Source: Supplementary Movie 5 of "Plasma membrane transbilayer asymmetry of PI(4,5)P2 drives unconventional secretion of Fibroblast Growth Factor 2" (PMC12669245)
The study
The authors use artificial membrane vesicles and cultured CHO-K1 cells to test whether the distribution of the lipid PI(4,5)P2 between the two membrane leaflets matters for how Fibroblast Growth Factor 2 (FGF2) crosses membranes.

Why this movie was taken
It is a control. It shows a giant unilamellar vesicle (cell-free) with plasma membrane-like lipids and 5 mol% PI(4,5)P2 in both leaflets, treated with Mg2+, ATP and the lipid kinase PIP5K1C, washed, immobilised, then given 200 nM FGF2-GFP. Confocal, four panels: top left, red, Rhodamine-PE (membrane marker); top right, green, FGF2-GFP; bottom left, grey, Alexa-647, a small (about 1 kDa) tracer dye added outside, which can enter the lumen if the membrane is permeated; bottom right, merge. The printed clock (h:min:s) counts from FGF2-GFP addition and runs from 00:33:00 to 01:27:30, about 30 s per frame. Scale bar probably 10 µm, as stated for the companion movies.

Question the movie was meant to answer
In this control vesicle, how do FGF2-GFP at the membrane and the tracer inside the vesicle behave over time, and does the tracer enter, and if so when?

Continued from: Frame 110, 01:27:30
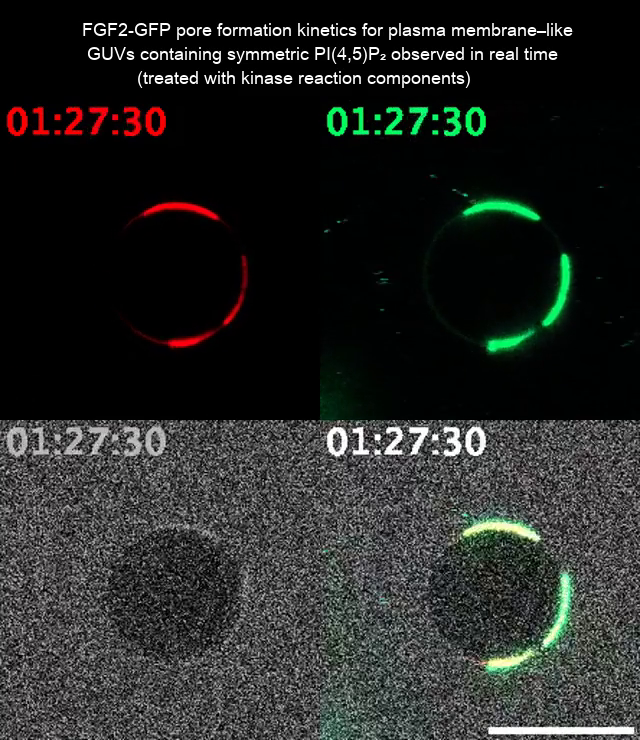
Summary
This cell-free system tests whether FGF2 bound to PI(4,5)P2 opens a bilayer that carries the lipid in both leaflets. By 33 min FGF2-GFP already sits in sharp-edged patches, probably lipid domains or protein clusters. The patches first rock back and forth, largely together and by up to about 17° in a minute, then settle by about 44 min. A flank spot lengthens by 38.5 min, mostly in one step that may be a change of optical section, and appears to join its neighbour by about 46 min. The pole-side patch lengthens slowly throughout, from about 44° to 65° of arc (roughly 3.9 to 5.4 µm); growth, coalescence or tilting could each contribute. Three separate patches persist to the end. A Rhodamine-PE-positive body wanders in the lumen from 38 min without visible FGF2-GFP, and a double-positive body sits on the outer face from 67 min, shrinking to a blunt tip by 81 min. The membrane excludes Alexa-647 through 86:30, and then the lumen fills to more than half the outside level within a minute. The movie shows long-lived FGF2 clustering, with permeation only at its very end.

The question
The movie answers it for this vesicle. FGF2-GFP is membrane-bound and patchy from the first frame (33:00); its initial binding precedes the movie. Luminal Alexa-647 stays at about 10% of the outside signal, the baseline, until 86:30. It rises to 21% at 87:00 and 60% at 87:30, two successive frames with an unchanged exterior. Tracer therefore enters between 86:30 and 87:30, about 87 min after FGF2-GFP addition, with no visible patch rearrangement and no FGF2-GFP accumulating in the lumen. The movie ends before filling is complete. In the paper's companion movies, a symmetric vesicle without kinase treatment stays dark until at least 100 min and is filling at 105 min, whereas an asymmetric one is dark at 40:00 and largely filled at 40:30. The treated control thus behaves more like the untreated symmetric vesicle. That fits slower opening when PI(4,5)P2 is in both leaflets and argues against kinase treatment alone making vesicles leak early, but with one vesicle of each it cannot prove either. Nor can it prove that FGF2 opened the pore: in a related assay with a different tracer, 68% of vesicles had leaked 60 min after FGF2-GFP addition, against about 12% without protein (PMC10267887).

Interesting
First, the FGF2-poor membrane loses about 80–90% or more of its Rhodamine-PE signal by 87.5 min, while the unsaturated part of the flank patch loses only about a quarter to a third of its 44 min level. FGF2-GFP on the FGF2-poor membrane also fades by more than half, as the pole-side patch extends. FGF2 may be driving or stabilising lipid segregation; bleaching plus GFP bleed-through could mimic this, and most patch signal is display-saturated. Confidence is high that the contrast rises, low on cause. Single-dye controls, a second lipid probe and FRAP would test it.

Second, the vesicle's outline narrows by about 3% between 33 and 86.5 min, in part as abrupt steps at 38:00 and 57:00, and by another 3% as the tracer enters. Refocusing or vertical movement explains the steps well. The final narrowing could be shrinkage or lost membrane area accompanying the leak, but confidence is low. Z-stacks with osmolarity controls would decide.

Third, the lumen fills with a time constant near 45 s after a delay of 87 min. This suggests a rare opening event rather than gradual seepage: tens of nanometre-wide pores, or one defect a few tens of nanometres wide, perhaps transient. Confidence is moderate on speed, since only two frames report it, and low on mechanism. Faster, longer imaging, a second tracer added late, larger dextrans and an oligomerisation-deficient FGF2 mutant would distinguish these.

